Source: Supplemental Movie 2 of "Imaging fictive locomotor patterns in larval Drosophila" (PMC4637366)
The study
The authors dissect the central nervous system out of third-instar Drosophila larvae, so that it receives no sensory feedback, image motor activity across thoracic and abdominal segments, and compare it with movements of intact larvae.

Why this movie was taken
It is part of the basic description of activity in the isolated nervous system, without electrical or drug stimulation. The calcium sensor GCaMP3 (brighter when calcium rises) is expressed, most likely with OK371-GAL4, in glutamatergic neurons, including all motor neurons. Wide-field epifluorescence, preparation dorsal side up; the paper images the ventral nerve cord from about T2 to A8/9. Left panel (Raw): fluorescence intensity in false colour, with a colour bar at far right. Right panel (DF): presumably change in fluorescence. The words Forward, Backward and Asymmetric are the authors' activity categories; a coloured square above a word appears to be their annotation. The clock runs 00:00 to 01:18 (apparently min:s); acquisition was 5 or 10 Hz. The length of the white scale bar is not stated. The caption is only a number, so the details come from the text and labels.

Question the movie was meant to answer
How does calcium activity change over time along the nerve cord, and how do its left and right sides compare?

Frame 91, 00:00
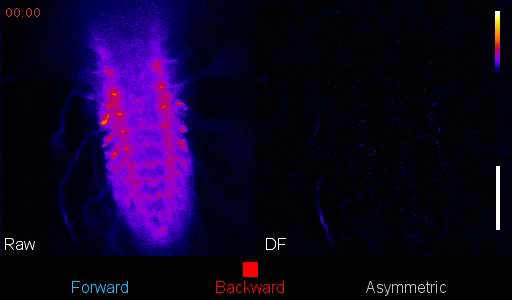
The isolated ventral nerve cord holds the circuits that drive larval crawling, repeated segment by segment on both sides of the midline. In each segment, premotor interneurons excite and inhibit motor neurons, whose glutamatergic axons leave through the segmental nerves to body-wall muscles. In intact larvae, forward crawling sends contraction from tail to head and backward crawling from head to tail, with both sides together; stronger activity on one side of the anterior segments accompanies head sweeps and turns. Here muscles and sensory feedback are gone, so any pattern must come from the central circuits, and GCaMP3 reports it as calcium rising in glutamatergic neurons, mostly a slow readout of firing bouts.

At this moment the cord is close to quiet. Resting GCaMP3 outlines two longitudinal bands with segmentally repeated bright spots, probably motor neuron processes and nerve roots, narrowing to the posterior abdominal tip, but almost no change signal appears in either side. The brighter spots on the left probably reflect expression or focus rather than greater activity. The faint signal along one nerve could be axonal calcium or slight drift. The authors already mark Backward, yet no wave is visible; a single frame cannot show direction, so the wave may be only starting.

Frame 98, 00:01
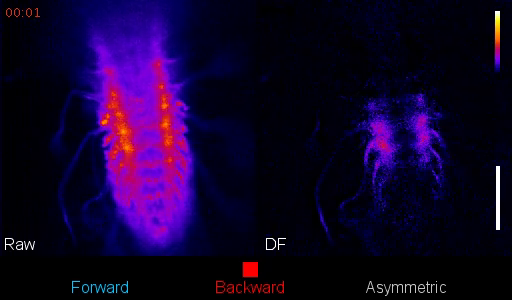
A backward wave is now under way, supporting the earlier guess that it was just starting. Calcium rises first in anterior segments on both sides, then recruits neurons progressively farther toward the tail; by 00:01 the strongest change is near mid-cord, the most anterior change signal is already weakening, and the posterior tip is still quiet. Successive pairs of nerve roots light up as the wave reaches them, so motor axons, not just glutamatergic interneurons, are probably being driven.

With no muscles or sensory feedback, this head-to-tail order must be generated centrally. Each active segment probably excites the next one back, while inhibitory premotor neurons help end its burst; the movie does not show those cells.

The two sides advance nearly together, as in symmetric crawling. The right begins slightly ahead and the left is now somewhat stronger, but tilt or focus could explain such small differences.

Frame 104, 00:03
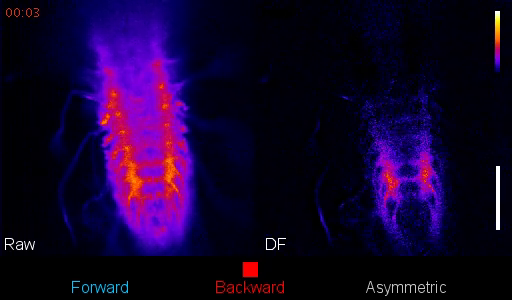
The backward wave keeps travelling and has now recruited posterior abdominal segments. The calcium peak has moved about two segments tailward at a fairly steady pace. The more anterior segments fade gradually behind it, so several neighbouring segments are elevated at once; overlapping bursts and slow GCaMP3 decay could both contribute. In intact larvae a whole wave takes roughly a second; without sensory feedback, central circuits still order the segments but pass activity along more slowly.

Signal near the tip runs mainly along the flanking roots while the neuropil between them stays dark, so it probably comes from motor axons of more anterior segments descending alongside the cord rather than from terminal neurons already firing.

Cross-bridges at the midline brighten in turn as the peak arrives. They are probably crossing motor neuron processes or glutamatergic commissural axons, and do not by themselves prove that one side drives the other. The sides are now closely matched, with the left peak at most a fraction of a segment farther back, fitting the symmetric backward category.

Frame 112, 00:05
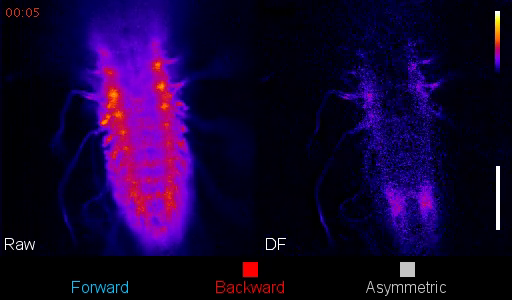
The backward wave is finishing in the posterior abdomen while a second bout starts at the front. The calcium peak moves one to two segments further tailward, slows, then fades almost in place on both sides, and the extreme tip never becomes strongly active. The last segments probably have no further neighbours to recruit, so their bursts end as excitation falls and GCaMP3 decays.

Before that ends, thoracic and anterior abdominal neurons begin to fire again. Their nerve roots brighten and the signal extends into the long nerves on the left, which suggests motor axons are involved. The two ends of the cord can therefore be active at once, separated by mid-cord segments with only weak, diffuse signal.

The new bout is less well matched across the midline: the right leads in the most anterior segments, while left activity is centred slightly farther back. This fits the Asymmetric mark, the fictive counterpart of a head sweep, although tilt may exaggerate the offset. It could also lead into another backward wave.

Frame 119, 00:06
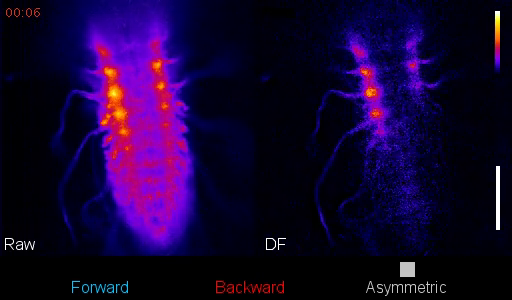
The cord has switched from a backward wave to a one-sided anterior bout. Posterior calcium has decayed to a faint haze, ending the wave, while four or five neighbouring left thoracic and anterior abdominal hemisegments rise steeply within about a second and a half. Their peaks stay in place and grow almost together, strongest in the middle, so this is co-activation rather than a travelling wave; mid-cord segments are not recruited. Left nerve roots stay lit, consistent with motor axon involvement.

The right loses its earlier lead but is not silent. Its two most anterior segments keep brightening, to roughly half the left's level, while the next one back stops rising and begins to fade. Tilt alone cannot explain that divergence, since the preceding wave was nearly balanced. In an intact larva, this pattern would probably shorten the left anterior body wall and bend the head that way.

Unequal descending drive from the brain or thoracic circuits, or crossed inhibition beginning to limit the right, could produce it. Calcium still rising at the right's front argues against complete suppression so far; both sides are probably being driven, the left harder.

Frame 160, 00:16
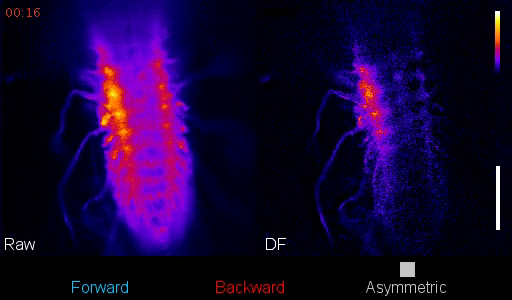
The left-sided bout has become a plateau. The anterior left hemisegments peak near 00:09 and then decline only gradually, still well above the right at 00:16. GCaMP3 would lose most of its signal within a few seconds of firing stopping, so these neurons probably keep firing, driven by sustained input or recurrent excitation. The peaks stay in their segments, and the most anterior one fades first.

The right front segments go on rising until about 00:07, then collapse almost to baseline within roughly a second and a half, while the left is still climbing to its peak. The two sides therefore fire together first and only then does the right switch off. Crossed inhibition that grows with the left bout would fit, as would drive shifting to the left.

As the discrete left peaks dim, signal fills in between them and small lateral spots persist, perhaps motor neuron cell bodies, where calcium accumulates and clears more slowly. Faint calcium also rises along the posterior cord from about 00:13, on both sides but about twice as strongly on the left. Descending motor axons or weakly recruited posterior neurons could carry it; no wave forms yet. In an intact larva, the plateau would probably resemble a held bend; lack of sensory feedback may prolong it.

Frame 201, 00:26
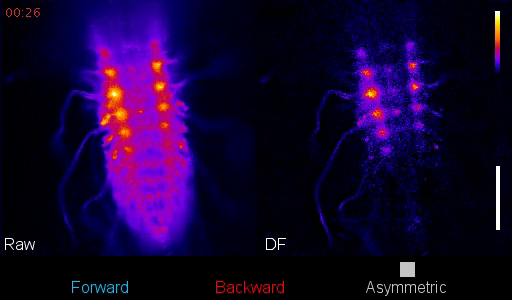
The cord interrupts the left-sided plateau with a weak forward wave, fails to build another, then starts a new anterior bout. From about 00:17 the left plateau dims from its front, and a forward anterior segment has lost about three quarters of its change signal by 00:19 before the wave arrives. Around 00:18 to 00:20 calcium peaks pass headward through mid-cord and into anterior segments on both sides, with right roots lit and the dimmed left segments brightening only a little. Right calcium falls again by 00:21. The wave circuit may inhibit segments ahead of it, or the plateau may have been ending anyway. The earlier posterior signal was probably this wave's beginning.

Between 00:20 and 00:22 posterior calcium rises again on both sides, and a small site near the terminal midline brightens, but no wave follows. In other isolated cords, posterior bursts also fail to become forward waves (PMC9018013). Here the signal drains away as left hemisegments reactivate together from about 00:23 at fixed, sharply separated sites, so the anterior bout may have cut it short.

The right follows roughly one to two seconds later, strongest in its most anterior segments. This looks like shared anterior drive arriving unequally; the right's recruitment argues against lasting crossed inhibition. The compact peaks, with small spots near the midline, suggest concentrated calcium in segmental neuropil, probably motor neuron dendrites or glutamatergic interneurons.

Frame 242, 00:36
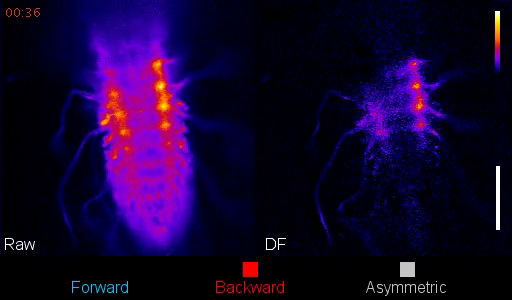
The cord hands the anterior bout from left to right, then begins another backward wave. From 00:26 to 00:31 left hemisegments decline while the right climb, so both are active for several seconds. By 00:32 to 00:34 the right peaks, with lit nerve roots, while the left falls almost to baseline. In an intact larva this would probably swing the head from left to right. The gradual overlap fits shifting drive better than an abrupt switch, though crossed inhibition could help silence the left.

Midline spots strengthen around 00:29 to 00:31, then fade as bands extend medially from the right peaks; they may be unpaired midline neurons or crossing processes, so my dendrite interpretation remains unproven.

From about 00:34 the left refills weakly and diffusely, with its nerve roots lit, in anterior hemisegments just behind its silent front. By 00:36 this weak left signal has shifted about a segment tailward and is growing, while the right's peak also shifts tailward as its most anterior segments dim. At the leading edge the two sides are already near the same level. The left therefore enters the wave from a weak anterior start rather than from no activity at all. Both marks fit this unequal start.

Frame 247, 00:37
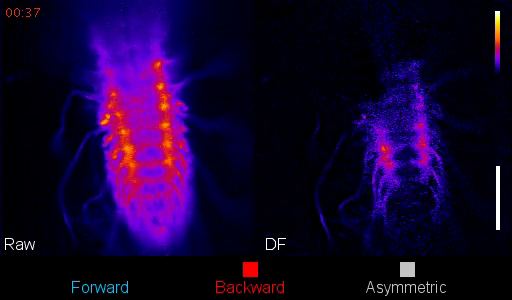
The backward wave has become bilateral, as the left's weak anterior start grows to match the right. In about a second, left calcium sharpens from diffuse signal into distinct mid-cord peaks, stronger in each successive segment, and advances about two segments tailward. The right peak moves at least as far, while its anterior segments dim in head-to-tail order. The same segment now peaks on the two sides within about a quarter of a second, and the left is slightly stronger, so its weak start did not delay it.

This suggests that circuits shared by the sides keep their timing together, through crossed excitation or common premotor drive, even when the strength of anterior motor output is lopsided. Since the left carried the wave weakly from an anterior segment, its growth may reflect recruitment of more motor neurons along the way rather than a late entry. Midline bridges brighten beside the peaks, as in the first wave, but cannot identify the coupling cells.

The right's anterior bout fades as the wave leaves, perhaps because inhibition behind it ends firing, though drive may simply have dropped. Descending roots brighten on both sides ahead of the still-dark posterior neuropil, consistent with motor axons carrying mid-cord output.

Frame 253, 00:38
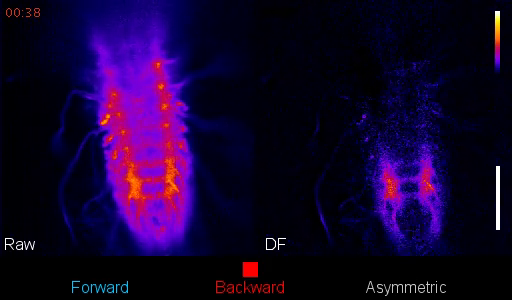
The backward wave has entered the posterior abdomen as a symmetric wave, its lopsided start now gone. Over about a second the calcium peak moves one to two segments tailward on both sides. The left stays a fraction of a segment ahead, then the right nearly draws level. This supports mid-cord coupling or shared premotor drive keeping the sides in step, and the authors' Asymmetric mark ends as the right's anterior excess disappears.

The active zone also becomes more compact: the right's long anterior trail fades, leaving two or three neighbouring segments strongly active on each side. Anterior drive has probably ended while each segment still recruits the next, perhaps with inhibition terminating activity behind the peak. More anterior roots dim as those leaving the newly active segments brighten, strengthening the motor axon interpretation. The terminal neuropil remains quiet.

A few lateral spots on the left outlast the wave, consistent with slower calcium clearance in cell bodies.

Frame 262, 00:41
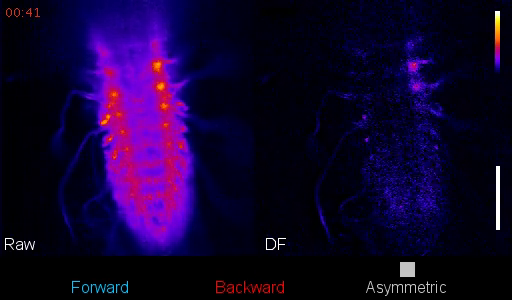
The backward wave ends in the posterior abdomen as the right anterior segments start a new bout. Calcium moves at most one more segment tailward on both sides by about 00:39, then fades nearly in place to haze by 00:41. The midline bridges and descending roots fade with it. As in the first wave, the terminal neuropil never becomes strongly active. The fade over about two seconds would fit firing that stops while GCaMP3 decays.

From late 00:39, before that signal has gone, two neighbouring right anterior hemisegments and their roots brighten together without spreading tailward, so motor axons are probably involved. The left shows only faint root signal. The wave was balanced until its end, so the asymmetry arises in anterior circuits or their descending input.

The right also led anteriorly after the first wave and dominated just before this one. A lasting right-biased drive could explain this, but two waves are too few to show that a wave's end triggers the bout, and the left later overtook the right last time.

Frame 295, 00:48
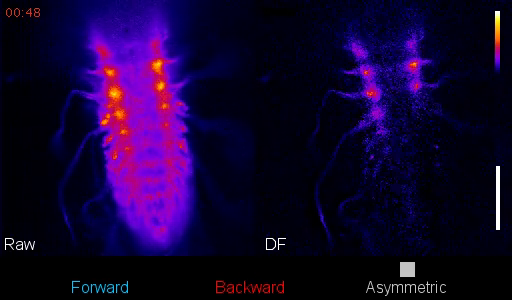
The right anterior bout builds, wanes, and is then joined by the left. From 00:41 to 00:43, right activity grows from two to about four or five hemisegments, strongest at the front. This amends my "without spreading tailward", but the front peaks keep rising in place, so it looks like graded recruitment rather than a wave. The bout then shrinks from its posterior edge over several seconds, perhaps because falling drive drops out the weakest-driven segments first.

Faint activity at the left front fades as the right peaks, which would fit crossed inhibition. Left roots brighten slightly at 00:47, and within about a second four or five left hemisegments rise together, with signal in their nerves. Over the same second the right's front also strengthens: its most anterior segment lights again and the next one brightens, although those behind hold or fade. Left recruitment therefore does not require right silence. Fresh input to the front of both sides fits this better than release of the left from inhibition as the right weakens.

The right-then-left order after the first wave recurs, but with a much longer right bout. The posterior cord stays quiet.

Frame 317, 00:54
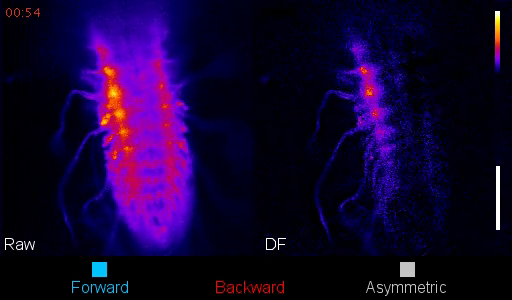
The cord completes the switch from right to left, then appears to begin a forward wave while the left bout continues. The right front, still brightening until about 00:48, collapses to baseline by 00:50, its more posterior segments going first, as four or five left hemisegments climb together to a peak near 00:50. The first left bout began the same way: both sides active together, then the right dropping out while the left was still rising. That repeated timing favours crossed inhibition that grows with the left bout, though drive could simply have shifted sides.

From about 00:51 the left settles into a slowly declining plateau, its most anterior segment fading early and lateral spots, probably cell bodies, gaining signal, much as in the first left bout. Sustained firing probably holds it up.

By 00:54 diffuse calcium rises through the posterior cord, more on the left than the right. The authors' Forward mark starts here, and similar signal preceded the earlier forward wave, so posterior circuits are probably being recruited independently of the anterior bout. No headward-moving peak is visible yet; a comparable posterior rise at 00:20 to 00:22 came to nothing.

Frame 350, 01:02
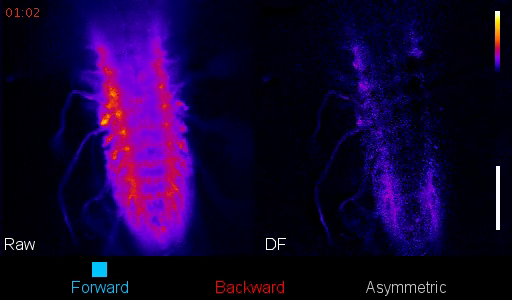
The cord completes a clear forward wave and appears to start another. From 00:55 to 00:59 calcium peaks move headward on both sides, from mid-to-posterior abdomen to anterior segments, with nerve roots and midline bridges lighting in turn. This confirms that the diffuse posterior rise at 00:54 was the wave's beginning. The same segment peaks on the two sides within about half a second all the way forward, while the left stays stronger and fades more slowly.

The left anterior bout drops sharply by 00:56, before the wave reaches those segments, which then brighten again at 00:58. The first left plateau also dimmed from its front just before the weak forward wave arrived. My "independently" was therefore too strong: the wave circuit may inhibit segments ahead of it, although both plateaus could have ended by coincidence.

A small site near the terminal midline brightens from about 00:58, then posterior calcium builds on both sides until 01:02. Terminal neurons may help start the next wave, but the same site lit at 00:22 without one following. The slow, broad build-up suggests excitation gathering over several segments; no headward shift is clear yet.

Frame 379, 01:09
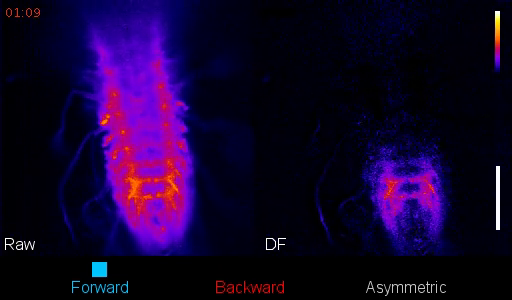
The posterior abdomen holds a long, symmetric burst before the forward wave begins to move. Calcium climbs on both sides from 01:02 to about 01:05, then stays almost in place until 01:07, with a slight dip. Only by 01:09 does a headward shift appear: a second midline bridge lights one segment farther forward while the more posterior neuropil dims. This supports the guess that excitation was gathering, but the terminal segments remain weaker than those a little ahead of them.

The hold probably reflects sustained excitation among neighbouring segments, with inhibition or too little drive delaying recruitment of the next. Absence of sensory feedback could prolong it, since feedback in intact larvae speeds wave progression.

The left anterior remnant and its roots fade to baseline without a new bout, and the two sides stay closely matched. The previous wave's left bias therefore probably came partly from the lingering left bout rather than from the wave circuit itself.

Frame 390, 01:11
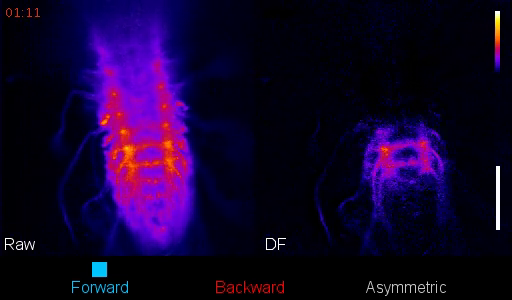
The forward wave has broken out of its posterior hold and is now travelling, recruiting about two more segments toward the head in roughly two seconds. Midline bridges stay fixed and light in succession, each brightening as the one behind it dims, so activity is being handed between segments. Neighbouring pairs still overlap, through overlapping bursts, slow GCaMP3 decay or both. Once the wave moves, recruitment no longer stalls; gathered excitation probably reached the threshold for driving the next segment, although released inhibition would look the same.

Behind the peak, the posterior neuropil loses its change signal while paired roots beside it become clearer, and on the left they continue into nerves beyond the cord. This strengthens the view that they are descending motor axons of the active segments, not terminal activity.

Both sides advance together, the left slightly brighter and the right perhaps a fraction of a segment ahead, within what tilt could produce. The anterior cord remains quiet, so no asymmetric bout is competing with this wave.

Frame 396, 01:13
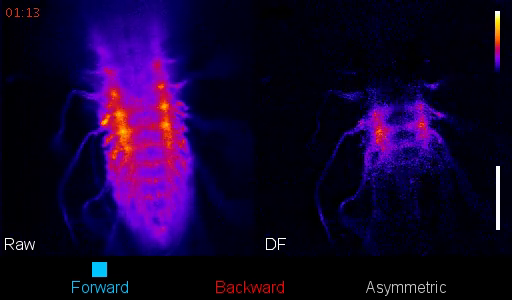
The forward wave keeps recruiting segments toward the head, advancing about one and a half segments in roughly 1.4 seconds, slightly faster than as it left the posterior abdomen. On each side, the segment just ahead of the old calcium peak brightens alongside it and then replaces it, and the next begins to rise. Midline bridges dim behind as fainter ones appear ahead. This fits a relay between overlapping bursts.

Motor output shifts with it. On the left, the roots descending beside the posterior cord fade, while a nerve leaving farther forward brightens along its length, strengthening the motor axon interpretation. Roots still farther forward light on both sides while neighbouring neuropil is only weakly active; some motor neurons there may be recruited early, or their axons may simply stand out better against the dark surround.

The right's apparent lead follows the slant of the bridges, so I now attribute most of it to the cord's orientation. The sides remain in step, the left slightly brighter, with no separate anterior bout.

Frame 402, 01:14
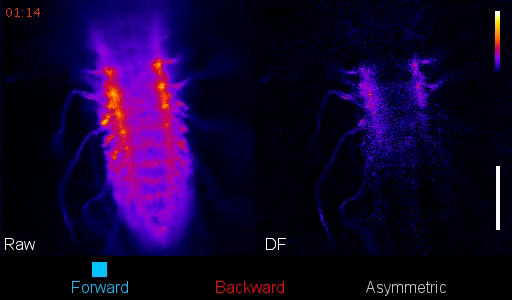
The forward wave has reached the anterior segments, and it has sped up: calcium shifts about two segments headward on both sides in just over a second. Several anterior segments now rise almost together while those behind dim. Peak change falls as the active zone spreads, perhaps because fewer neurons fire, or fire less, in each segment, although focus could also weaken anterior signal.

The anterior roots that were lit ahead of their neuropil now have active neuropil beside them, and a still more anterior pair then brightens. This favours my guess that some motor neurons there were recruited early over mere root visibility.

Midline bridges fade without clear successors in front, so strong bridge signal is not needed for the sides to advance together. The left keeps a longer diffuse trail, probably decaying calcium or lingering firing, but the fronts remain matched once the cord's slant is allowed for. No separate one-sided bout is evident.

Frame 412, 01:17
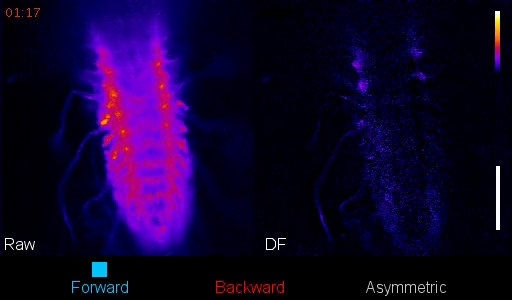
The forward wave ends in the most anterior visible segments while the posterior abdomen begins to refill with calcium, probably the start of another forward wave. Until about 01:15 activity moves roughly one more segment headward on both sides. It then breaks into compact spots that dim almost in place as their roots fade, as expected when no further segments can be recruited and GCaMP3 decays. The left spots last longer, but neither side starts an asymmetric bout, so a wave's arrival at the front does not by itself trigger one.

From about 01:16 diffuse signal builds along the posterior cord, strengthening on both sides by 01:17, with no headward-moving peak yet. The previous forward wave ended with the same overlap. Long-range signals from the front or recovery of posterior excitability could link successive waves, though independent posterior drive would look alike.

The long left nerves stay faintly lit after their roots dim, so their signal tracks firing poorly, through slow axonal clearance or slight drift.

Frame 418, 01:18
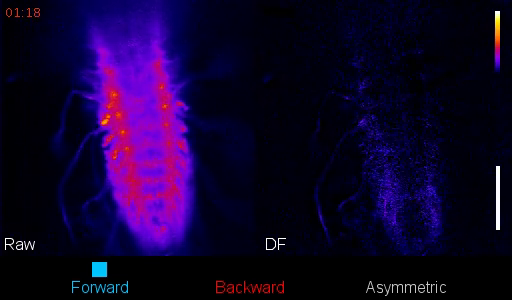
The cord completes its handover from the finished forward wave to renewed posterior activity. Calcium in the last anterior segments decays in place to near baseline, the right slightly before the left, and no one-sided bout replaces it. Over the same second, two longitudinal bands strengthen in the posterior abdomen, where glutamatergic neurons are probably being recruited in several segments together. The terminal tip stays weaker, and neither a headward-moving peak nor clear midline bridges appear, so this resembles the gathering phase before the last wave. The Forward mark supports that reading, but the movie ends before a wave can be seen.

The right band has nearly caught up posteriorly, suggesting shared drive to both sides. The left's diffuse signal still reaches farther forward, perhaps as residue of the previous wave.

Posterior calcium was already rising before the anterior signal disappeared, so full anterior decay is not required to restart it. Without sensory feedback, central circuits can therefore apparently repeat forward cycles, while asymmetry remains a separate, mainly anterior pattern.

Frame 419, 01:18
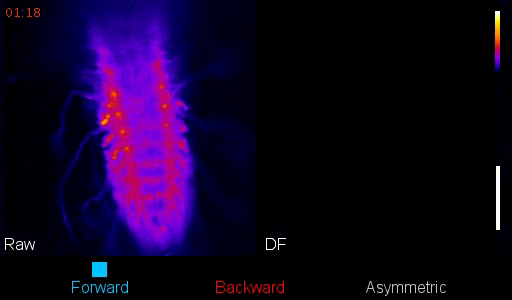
The cord does not visibly change in this last step: the raw GCaMP3 signal keeps essentially the same level and pattern along both sides, including the posterior abdomen where calcium had been building. The change signal vanishes from the cord, nerves and background all at once, within the same clock second. Neurons could not do this, since GCaMP3 takes far longer to decay and the raw signal would have to fall too, so the change panel has probably just run out of processed frames.

The blank therefore says nothing about whether posterior firing stopped. The authors' Forward mark is still on, and the posterior segments were probably still gathering excitation on both sides, but no headward-moving peak is seen. Whether this build-up became a third full forward wave remains open.

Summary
The isolated nerve cord generates segmental motor patterns without muscles or sensory feedback. GCaMP3 reports slow calcium bouts in glutamatergic neurons, and lit roots and nerves suggest that motor neurons take part. The circuits probably relay excitation between neighbouring segments, with inhibition helping to end each burst; the movie does not show the cells responsible.

A backward wave ran tailward at about 00:01–00:06. Both anterior sides then fired, the right dropped out by 00:09, and the left held a plateau (00:16). A weak forward wave interrupted it at 00:18–00:21, and a further posterior rise at 00:20–00:22 came to nothing. A renewed left bout passed to the right by 00:32–00:34. A second backward wave started unevenly, matched by 00:37–00:38 and faded by 00:41, as a right anterior bout began. The left replaced it at 00:48–00:50. A clear forward wave followed at 00:54–00:59. Another gathered posteriorly from about 01:02, travelled headward from 01:09 (01:11) and ended near 01:17, while posterior calcium was rising again.

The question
The movie answers the descriptive question clearly for this preparation. Calcium either travels along the cord in segmental order, tailward (00:01–00:05, 00:36–00:41) or headward (00:55–00:59, 01:09–01:15), or rises in place in anterior segments. During established waves the same segment on the two sides usually peaks within about a quarter of a second, as at 01:11. Anterior bouts favour one side strongly: left at 00:16, right at 00:41. The categories can overlap, as when the weak forward wave crossed the left plateau. The movie only partly addresses timing and strength, because slow GCaMP3, focus and tilt blur small left-right differences. It does not show which cells couple segments or sides.

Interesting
1. The second backward wave began strongly on the right and only weakly on the left, yet kept nearly the same timing on both, and the left grew to match by 00:37–00:38. Circuits linking the sides may set timing separately from strength. Confidence is moderate that this occurred, low on mechanism. Cords cut along the midline made no waves in other work, although damage limits that result (PMC9018013); silencing commissural interneurons during imaging would be a cleaner test.

2. Posterior calcium rose for seconds and stalled (01:02–01:07) before travelling headward, rose weakly at 00:20–00:22 without a wave, and rose again at 01:16 before the anterior signal had gone. Forward waves may need enough gathered posterior excitation. Isolated posterior segments burst on their own (PMC9018013), so anterior activity is probably not needed to restart it. Confidence is moderate for the pattern, low for a threshold. Graded optogenetic drive of posterior segments could test it.

3. Both left plateaus lost anterior calcium just before a forward wave reached those segments: partly at 00:17–00:19, and sharply by 00:56. The wave may inhibit circuits ahead of it, but coincidence is possible with only two cases. Confidence is low to moderate. Patch recordings from anterior motor neurons during many waves could detect inhibitory input.

